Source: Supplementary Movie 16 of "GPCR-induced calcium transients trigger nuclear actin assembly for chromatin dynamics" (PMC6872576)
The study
The authors stimulate living NIH3T3 mouse fibroblasts with ligands of G protein-coupled receptors or with calcium-raising drugs, film actin in the nucleus, and test which signalling proteins and actin regulators matter.

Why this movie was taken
It is one condition in a silencing and re-expression series for INF2, a formin (actin regulator) previously linked to calcium signalling. Cells received siRNA against INF2 (AlexaFluor 647-tagged) and BFP alone, without added INF2, and were stimulated with 20 µM LPA, a receptor ligand found in serum. Gray: nAC-GFP, a stably expressed anti-actin nanobody with a nuclear localization sequence. Red: AC-mCherry-NES, a transfected actin probe with a nuclear export signal, for cytoplasmic actin. Left panel, gray alone; right panel, gray and red merged. BFP and siRNA signals do not appear as separate panels. Confocal; clock in min:s, 00:00 to 03:25, about 5 s per frame. In sister movies the stimulus is added at time zero and the scale bar is 20 µm; neither is confirmed here.

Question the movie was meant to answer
In cells with INF2 silenced, does actin in the nucleus or cytoplasm change after LPA, and if so when and in which cells?

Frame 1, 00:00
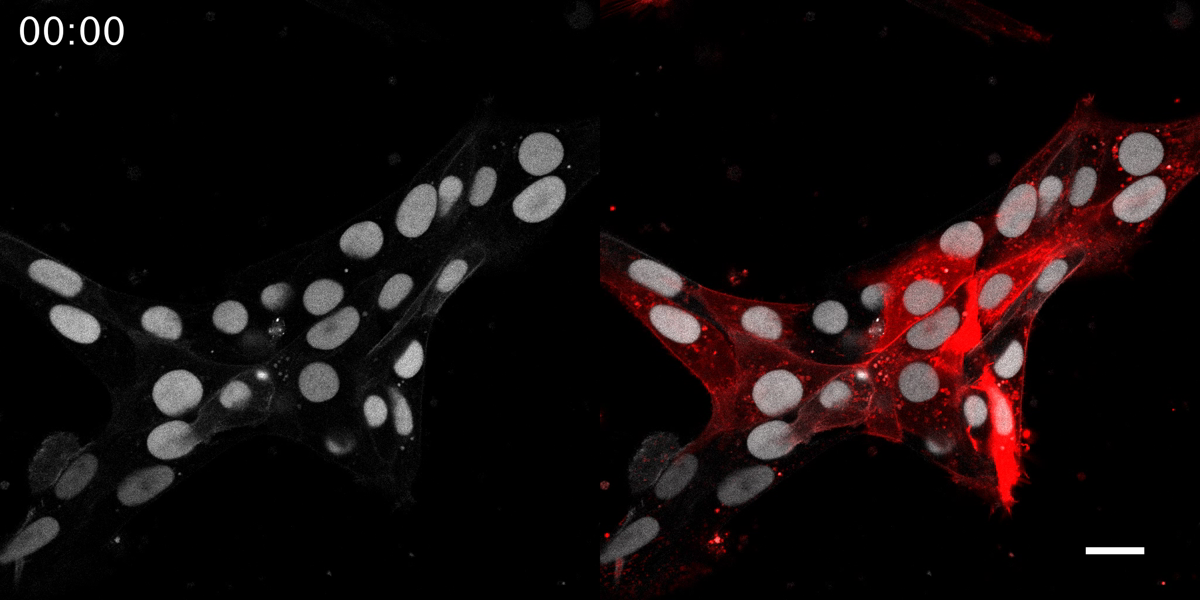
These are NIH3T3 fibroblasts joined in a branching sheet, with actin followed in two compartments. nAC-GFP is concentrated in nuclei, where polymerization would gather it into filaments or a rim against the diffuse pool. AC-mCherry-NES reports cytoplasmic actin. From other work, LPA receptors act through Gq and phospholipase C to release calcium from the ER within seconds, and calcium/calmodulin can activate INF2, a formin that assembles actin at ER membranes and around the nucleus. LPA also drives G12/13–RhoA signalling, which favours stress fibres and contraction. Silencing INF2, with BFP alone giving no rescue, asks whether any actin response to LPA survives; neither knockdown nor BFP can be checked cell by cell here.

At the start, nuclear actin looks at rest: nAC-GFP fills the nuclei with an even grain, without evident filaments or a bright rim, and its differing brightness probably reflects expression and focal depth. In the cytoplasm, the actin probe marks cell borders, a few fibres and scattered puncta, with no consistent perinuclear ring. Its level varies widely between cells, as expected after transient transfection, so each cell must be compared with itself. The inward-curving free edges suggest the sheet is already under contractile tension.

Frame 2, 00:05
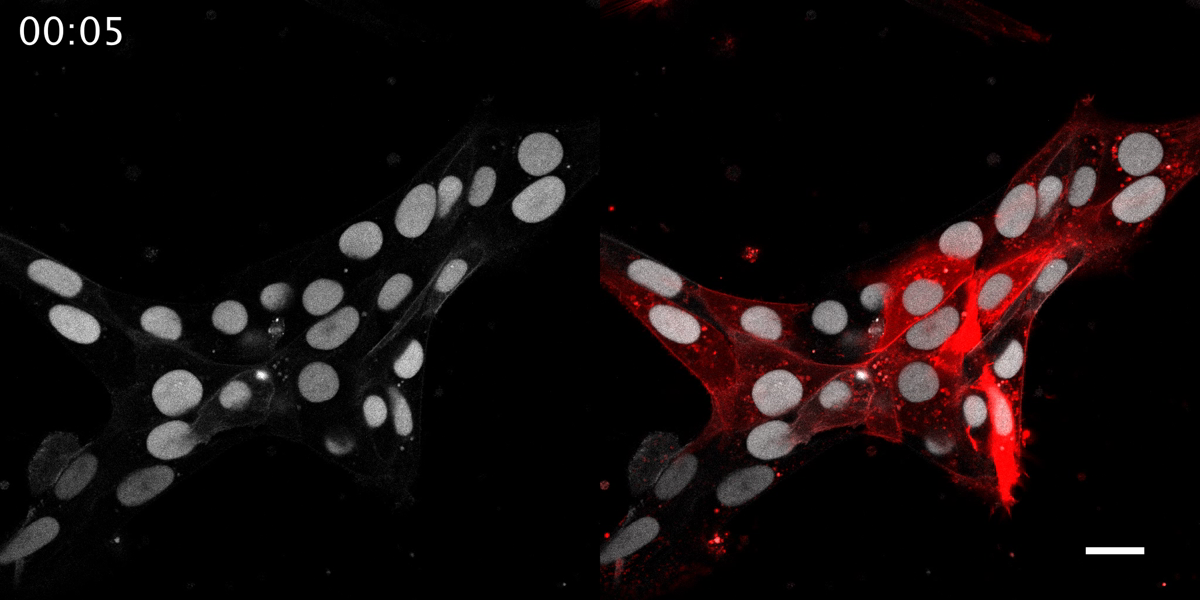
Neither actin pool has visibly responded after the first five seconds. nAC-GFP stays diffuse in the nuclei, including the large ones at the centre of the sheet, with no filaments or bright rim; the narrow nucleus beside the right free edge carries one faint speck, and the small central cell a compact bright spot at its rounded end, already present at 00:00. AC-mCherry-NES still marks the same cell borders, fibres and puncta, and no ring of cytoplasmic actin has formed around the nuclei. The free edges keep their curvature. Nearly all nuclei look slightly brighter and crisper together, which a small focus shift explains.

This calm does not yet show that losing INF2 blocks the response. A clump of floating debris is carried about 11 µm while the cells stay put, so the medium has probably just been disturbed, as it would be if LPA went in now. The ligand may still be mixing, and calcium release, which this movie does not report, may only be starting. Actin assembly would have to follow that signal, so this frame is best treated as a second baseline for each cell.

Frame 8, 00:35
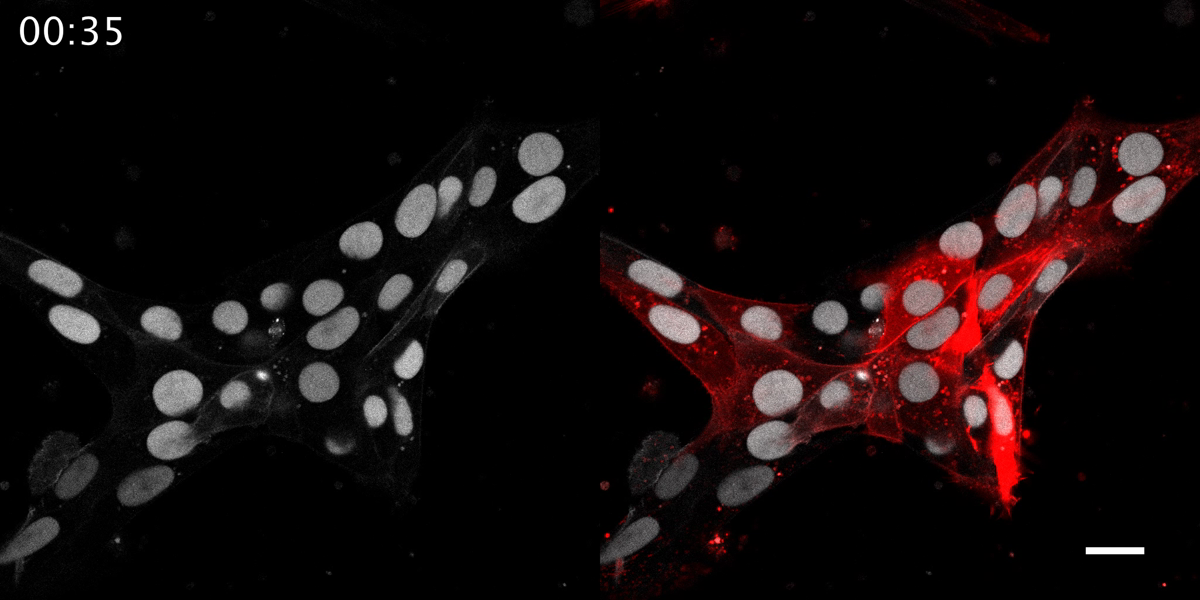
Both actin pools stay essentially at rest for another thirty seconds. Nucleus by nucleus, nAC-GFP stays diffuse, with no filaments and no rim that builds and fades, and the faint speck in the narrow nucleus by the right free edge neither grows nor spreads. AC-mCherry-NES holds the same borders, fibres and puncta in both bright and dim cells, and no perinuclear ring appears. The free edges keep their curvature, so any RhoA-driven contraction has not yet visibly deformed the sheet. Only the thin rounded lobe beside a dim nucleus at the sheet's lower-left end looks somewhat more ruffled, without changing its footprint, which could be ordinary membrane movement or focus.

This calm is more informative than the first five seconds. In the matched control-siRNA movie, nuclear filaments appear in the first cells by about 00:10, and by 00:30 many nuclei have them while cytoplasmic actin brightens around some. If LPA was added at time zero here too, and the floating debris that was swept along until 00:10 suggests that it was, the silence fits loss of the formin that probably couples calcium to actin. A weak calcium signal remains possible, since calcium is not reported.

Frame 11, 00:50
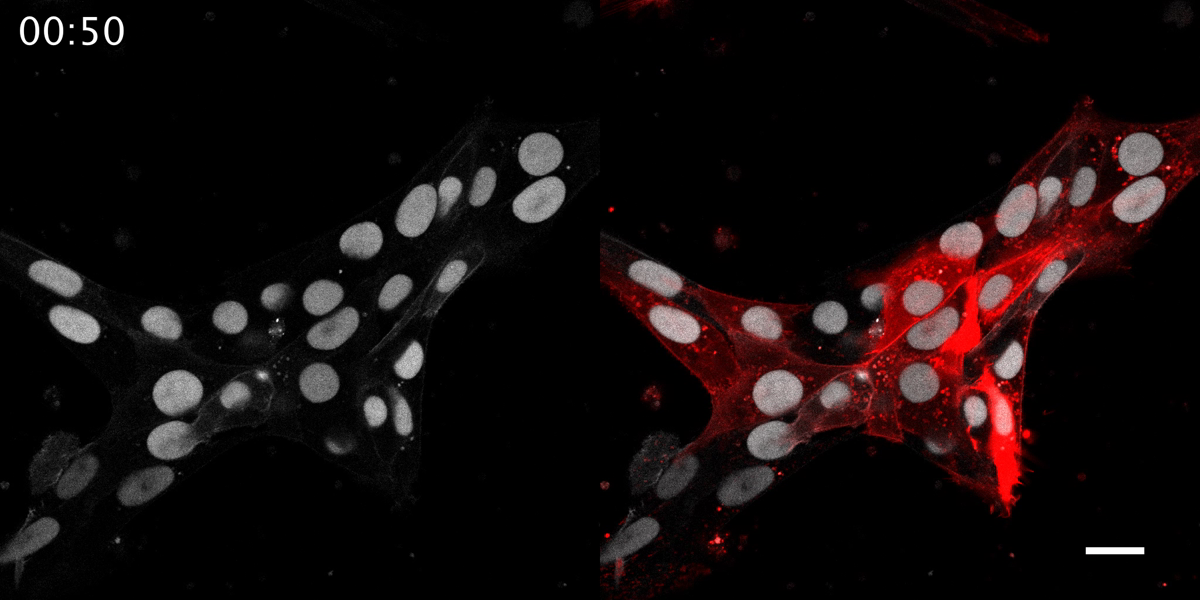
Both actin pools remain at rest between 35 and 50 s. Across the sheet, nAC-GFP stays diffuse with no new filaments or rim, and AC-mCherry-NES gathers no ring around the nuclei in either strongly or weakly expressing cells. The free edges have not drawn in, so no contraction is visible. At the tip of the brightest cell, thin spikes bend and curl while the cell body stays anchored, so small peripheral protrusions still move although no triggered assembly appears.

In the small central cell, which has some nAC-GFP outside its nucleus, the compact spot near the rounded end dims. Nuclei across the sheet dim slightly with it, and AC-mCherry-NES brightens a little, so the imaged plane is probably drifting and no local actin is being lost.

If LPA was present from time zero, the continued silence strengthens the case that INF2 is needed for a fast response, though a weak calcium signal still cannot be excluded.

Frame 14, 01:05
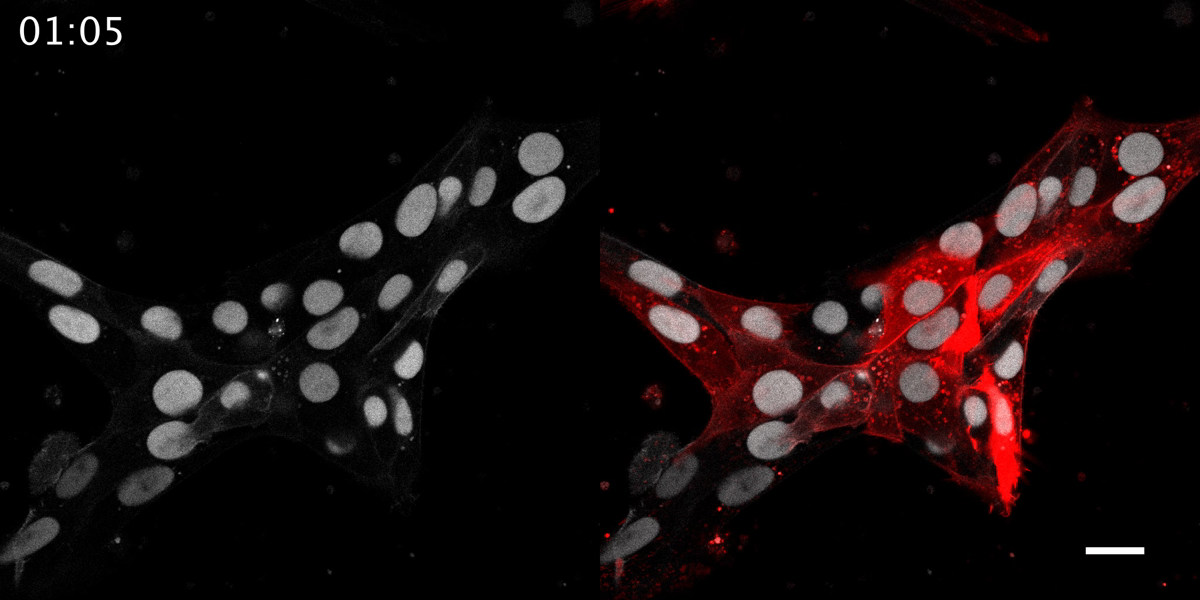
Neither actin pool responds between 50 and 65 s. nAC-GFP forms no filaments or rim in bright or dim nuclei, and AC-mCherry-NES forms no perinuclear ring at any point in the interval, so a pulse lasting more than a few seconds is unlikely to have been missed. In the small central cell, the compact spot near the rounded end persists next to a clear curved border, at its dimmest as the slow focus drift continues, and nothing spreads from it to the nucleus or to neighbouring cells.

The cell borders are also informative. In other cells, calcium-activated INF2 builds actin at the ER and around the nucleus within seconds to a minute while cortical actin is briefly lost, with stress fibres much less affected [PMC5140269]. Here the borders keep their signal, so neither half of that exchange is visible. The unchanged free edges likewise show no obvious contraction, although RhoA-driven tension could rise without deforming the sheet. This fits INF2 loss, but without a calcium readout it cannot prove that the signal arrived.

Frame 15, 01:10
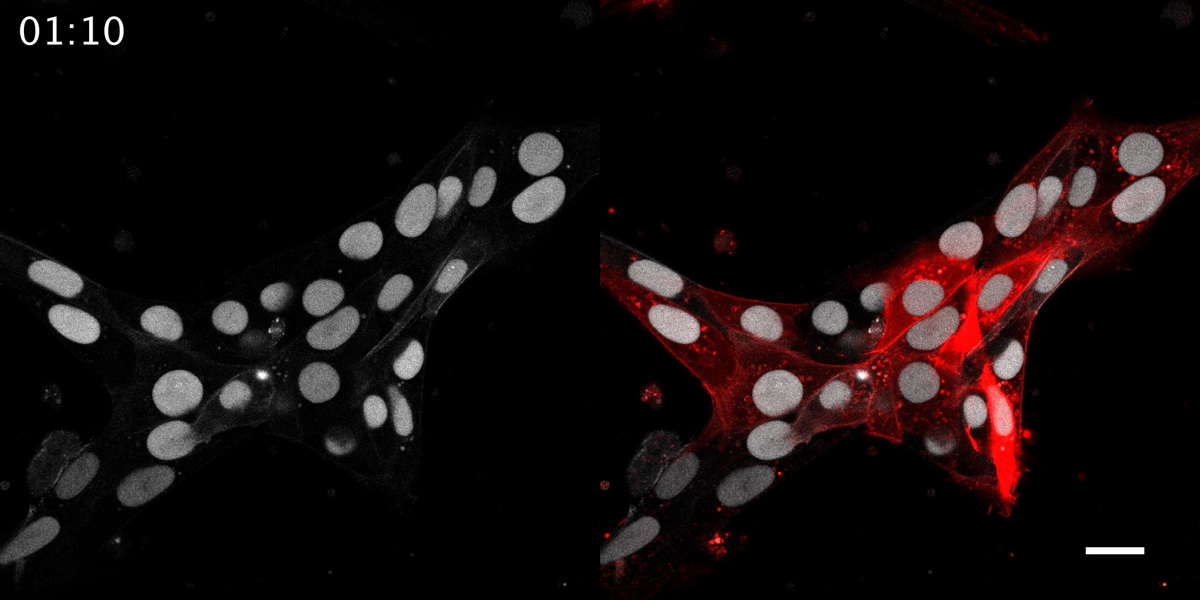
Still no actin response appears: nAC-GFP builds no filaments or rim, and AC-mCherry-NES forms no perinuclear ring. The imaged plane has moved: nearly every nucleus brightens in this single step while AC-mCherry-NES falls across the sheet, the brightest cell loses its broad upper arm while its nucleus shows a fuller oval, and the rounded lobe at the sheet's lower-left end gains a sharper outline. Contraction could also lift cell bodies, but the anchored tip and free edges barely move, and a simultaneous change in every cell is not how calcium-driven assembly spreads through a population.

In the small central cell, the compact spot regains full intensity as the nuclei do. It has been there since the first frame, so it is a standing structure seen better in the new plane and gives no sign of local assembly.

The same holds for the narrow nucleus beside the right free edge. Its speck, faint since the first seconds, now stands out clearly. It could be a small nuclear actin cluster, a probe aggregate or a fold above the nucleus, but it did not arise at this moment.

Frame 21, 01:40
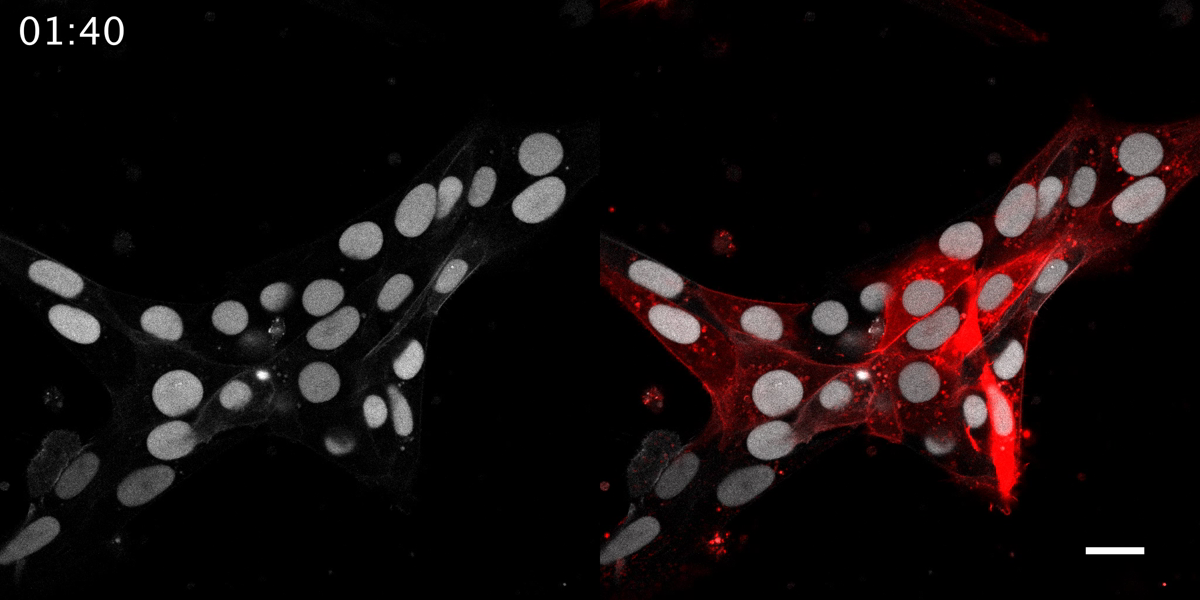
Neither actin pool mounts a response between 70 and 100 s. nAC-GFP stays diffuse in bright and dim nuclei alike, with no filaments or rim, and AC-mCherry-NES forms no ring around the nuclei, even in strongly expressing cells. Borders and fibres keep their signal and the free edges keep their curvature, so there is still no visible cortical actin loss or contraction.

With the focus now steady, the speck in the narrow nucleus beside the right free edge stays discrete and neither elongates nor spreads. That looks more like a small pre-existing cluster or overlying fold than a wave of polymerization.

The intense spot in the small central cell holds its place and brightness for the full 30 s, as expected for a stable actin-rich fold or probe aggregate.

If LPA was present from time zero, a fast calcium-driven burst should have come by now: in the matched control-siRNA movie, filaments appear from about 00:10 and many nuclei still hold them at this time. The silence therefore fits INF2 loss, though calcium itself remains unmeasured.

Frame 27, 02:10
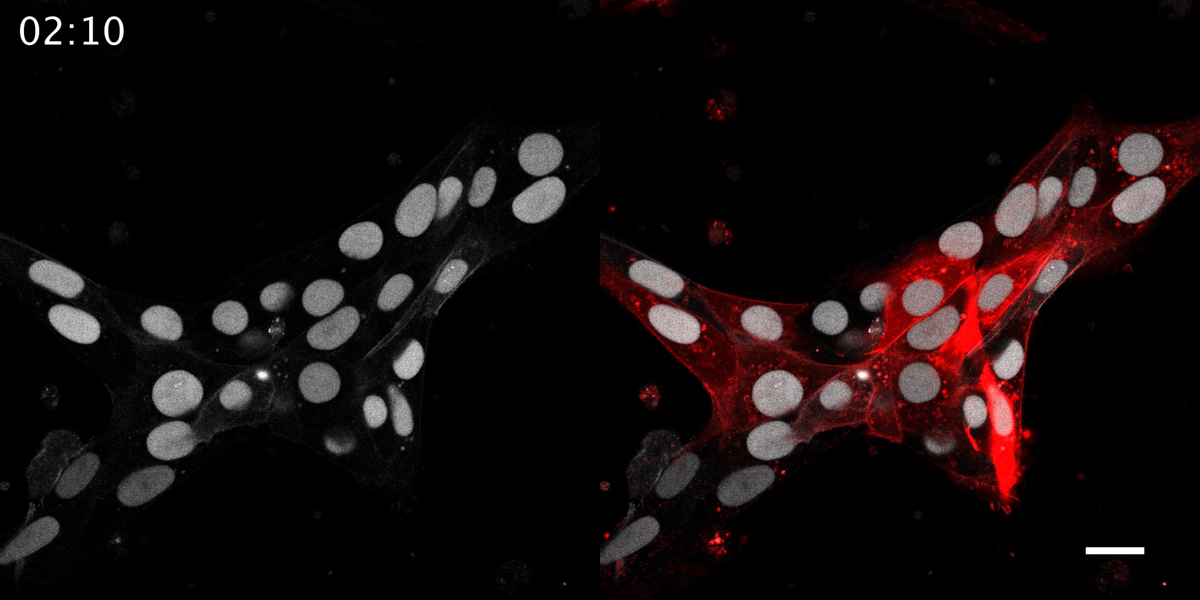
The cells still show no actin response between 100 and 130 s. nAC-GFP stays diffuse in the nuclei, with no filaments or rim forming, and AC-mCherry-NES gathers no perinuclear ring and stays along the same borders and fibres. The free edges also hold their curvature, so no contraction is visible; only the fine spikes at the brightest cell's tip curl and shorten by roughly a micrometre, a local protrusion movement not shared by other cells.

The speck in the narrow nucleus by the right free edge has now stayed discrete for about two minutes, without growing into filaments. This favours a stable cluster or an overlying fold over a triggered assembly wave.

The long silence also bears on other actin assemblers. In other work, serum, which contains LPA, drives nuclear actin bursts lasting under a minute through mDia1 and mDia2 [PMC4577826]. If LPA reached these cells at time zero, any remaining formins are not producing a visible burst without INF2. Either INF2 is needed for this response, or the stimulus failed to engage the cells; without a calcium readout, this movie cannot separate the two.

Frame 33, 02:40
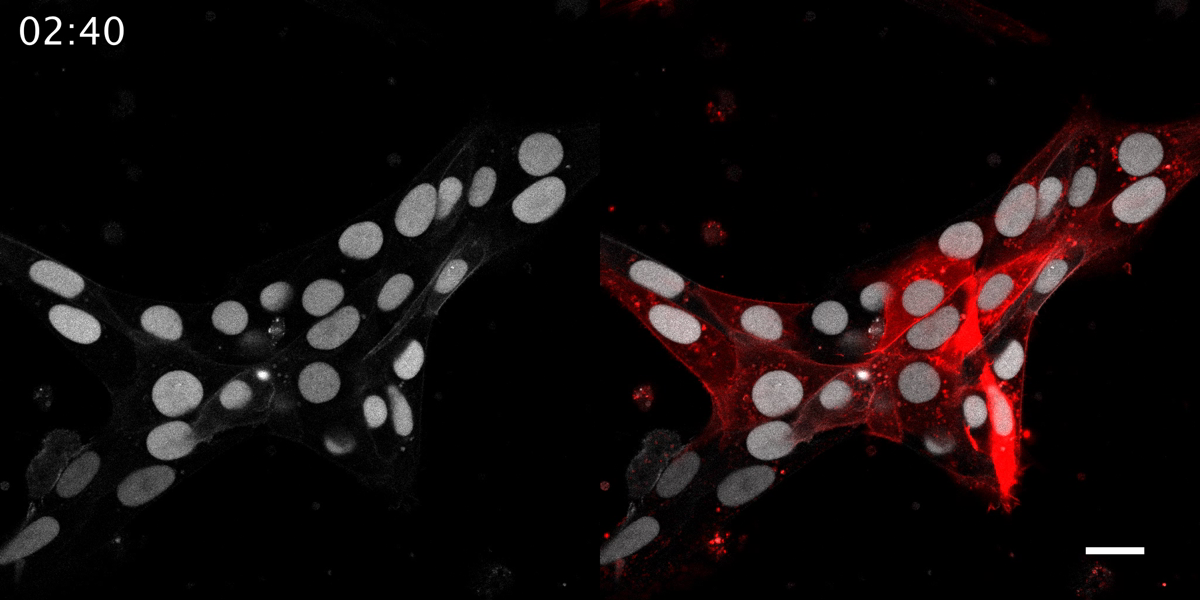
The fibroblasts still mount no actin response between 130 and 160 s. nAC-GFP stays diffuse in the nuclei without filaments or a rim, AC-mCherry-NES forms no perinuclear ring, and the free edges and the intense spot in the small central cell hold their places.

The large round nucleus left of the small central cell also carries a few faint specks. These specks, and the brighter one in the narrow nucleus by the right free edge, keep their contrast and position, and the fibres in the upper arm look the same, so there is no sign of filament disassembly or of RhoA-driven stress-fibre growth. Short spikes splay at the brightest cell's tip, again without a response in its nucleus or neighbours.

In many cell types, the first LPA-triggered calcium peak decays within a minute or two. In the matched control-siRNA movie, the nuclear filaments are already thinning out by this time. If LPA arrived at time zero, the main window for a calcium-driven burst has passed, so a delayed response is becoming a weaker explanation than INF2 loss or failed stimulation.

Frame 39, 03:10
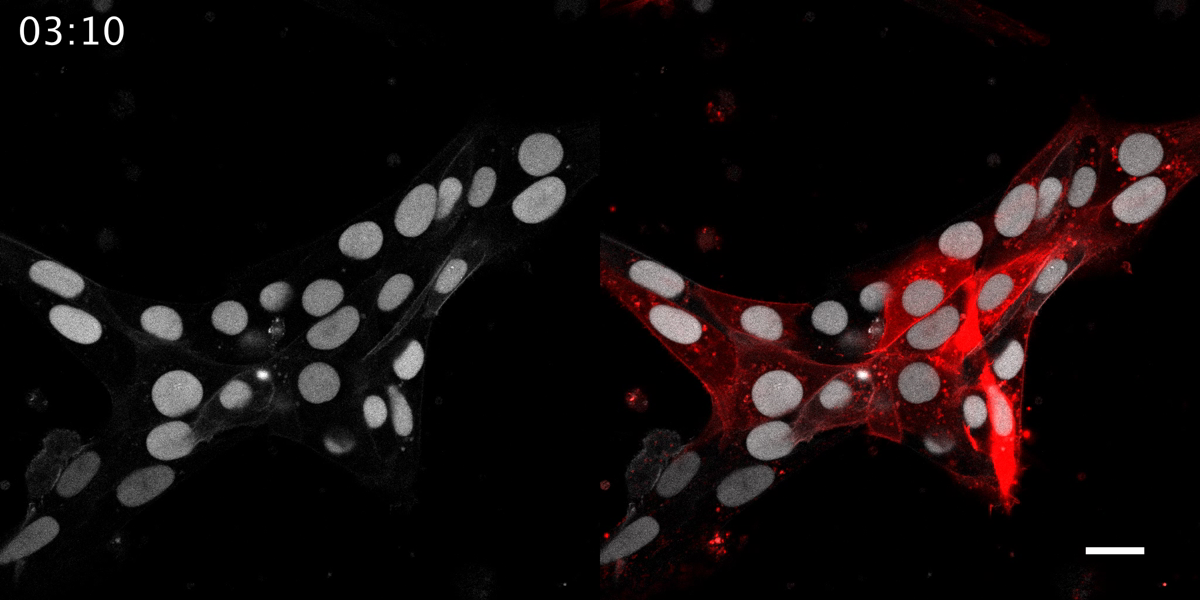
The fibroblasts remain without a visible actin response between 160 and 190 s. nAC-GFP stays diffuse in bright and dim nuclei alike, without a rim or filaments, and AC-mCherry-NES forms no perinuclear ring in any cell where it can be judged; the brightest cell's intense cytoplasm could hide a weak one. The few specks in the large round nucleus left of the small central cell persist without spreading, so small stable clusters or overlying folds still fit better than triggered polymerization.

Borders, puncta and free edges also hold their places, so the resting cytoplasmic network persists under these conditions, presumably maintained by other actin assemblers, and no slower contraction has emerged. That missing contraction says little about whether LPA arrived. In other work, LPA-induced contraction of NIH3T3 cells was scored after 30 minutes [PMC8191289], and in the matched control-siRNA movie the cells keep their outlines too although their nuclei respond. Calcium is the missing measurement: without it, a weak signal in these cells cannot be told apart from loss of INF2 downstream.

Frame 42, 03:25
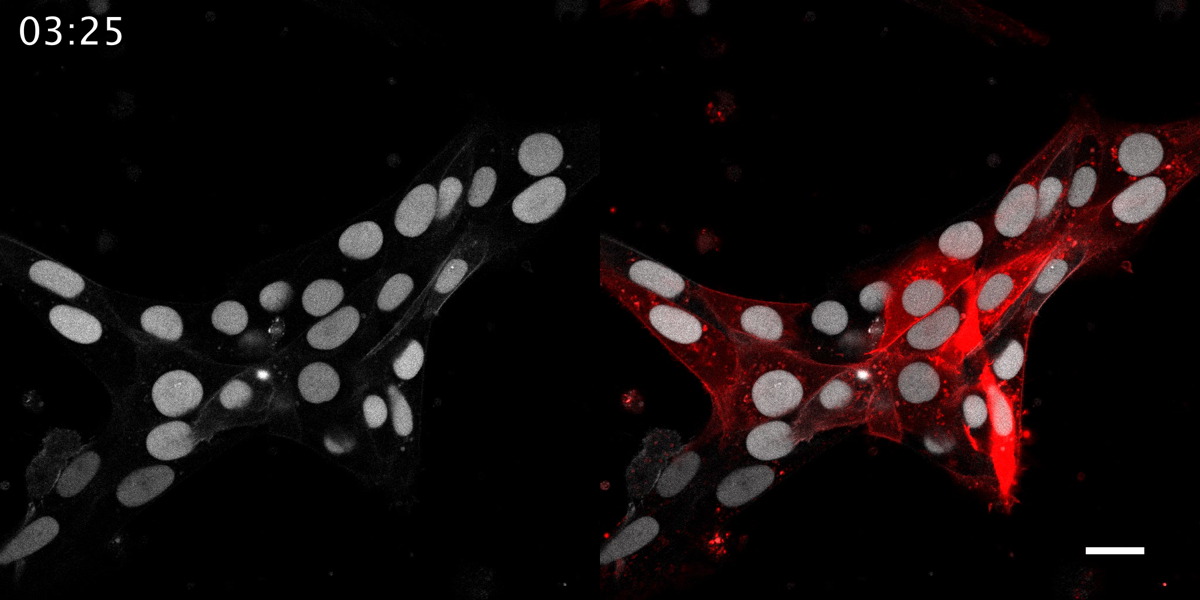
The fibroblasts end the movie as they began it, with no actin response to LPA visible in either compartment. Between 190 and 205 s, nAC-GFP stays diffuse in bright and dim nuclei alike, and AC-mCherry-NES keeps its borders, fibres and puncta without building a perinuclear ring. The specks in the large round nucleus and in the narrow one by the right free edge persist without elongating, as expected for stable clusters or overlying folds. The free edges keep their curvature, so no change in tension has deformed the sheet.

Because the silence is shared by all the cells that can be judged, whatever their probe level, low probe expression is an unlikely cause. It fits a model in which INF2 links receptor-released calcium to actin assembly in both compartments, while other assemblers maintain the resting network. The matched movies support this: control-siRNA cells build nuclear filaments and brighten around some nuclei within the first half minute, and some cells given INF2 back do so within the first minute. Failed stimulation in this one dish is not strictly excluded, because neither calcium nor the knockdown is shown.

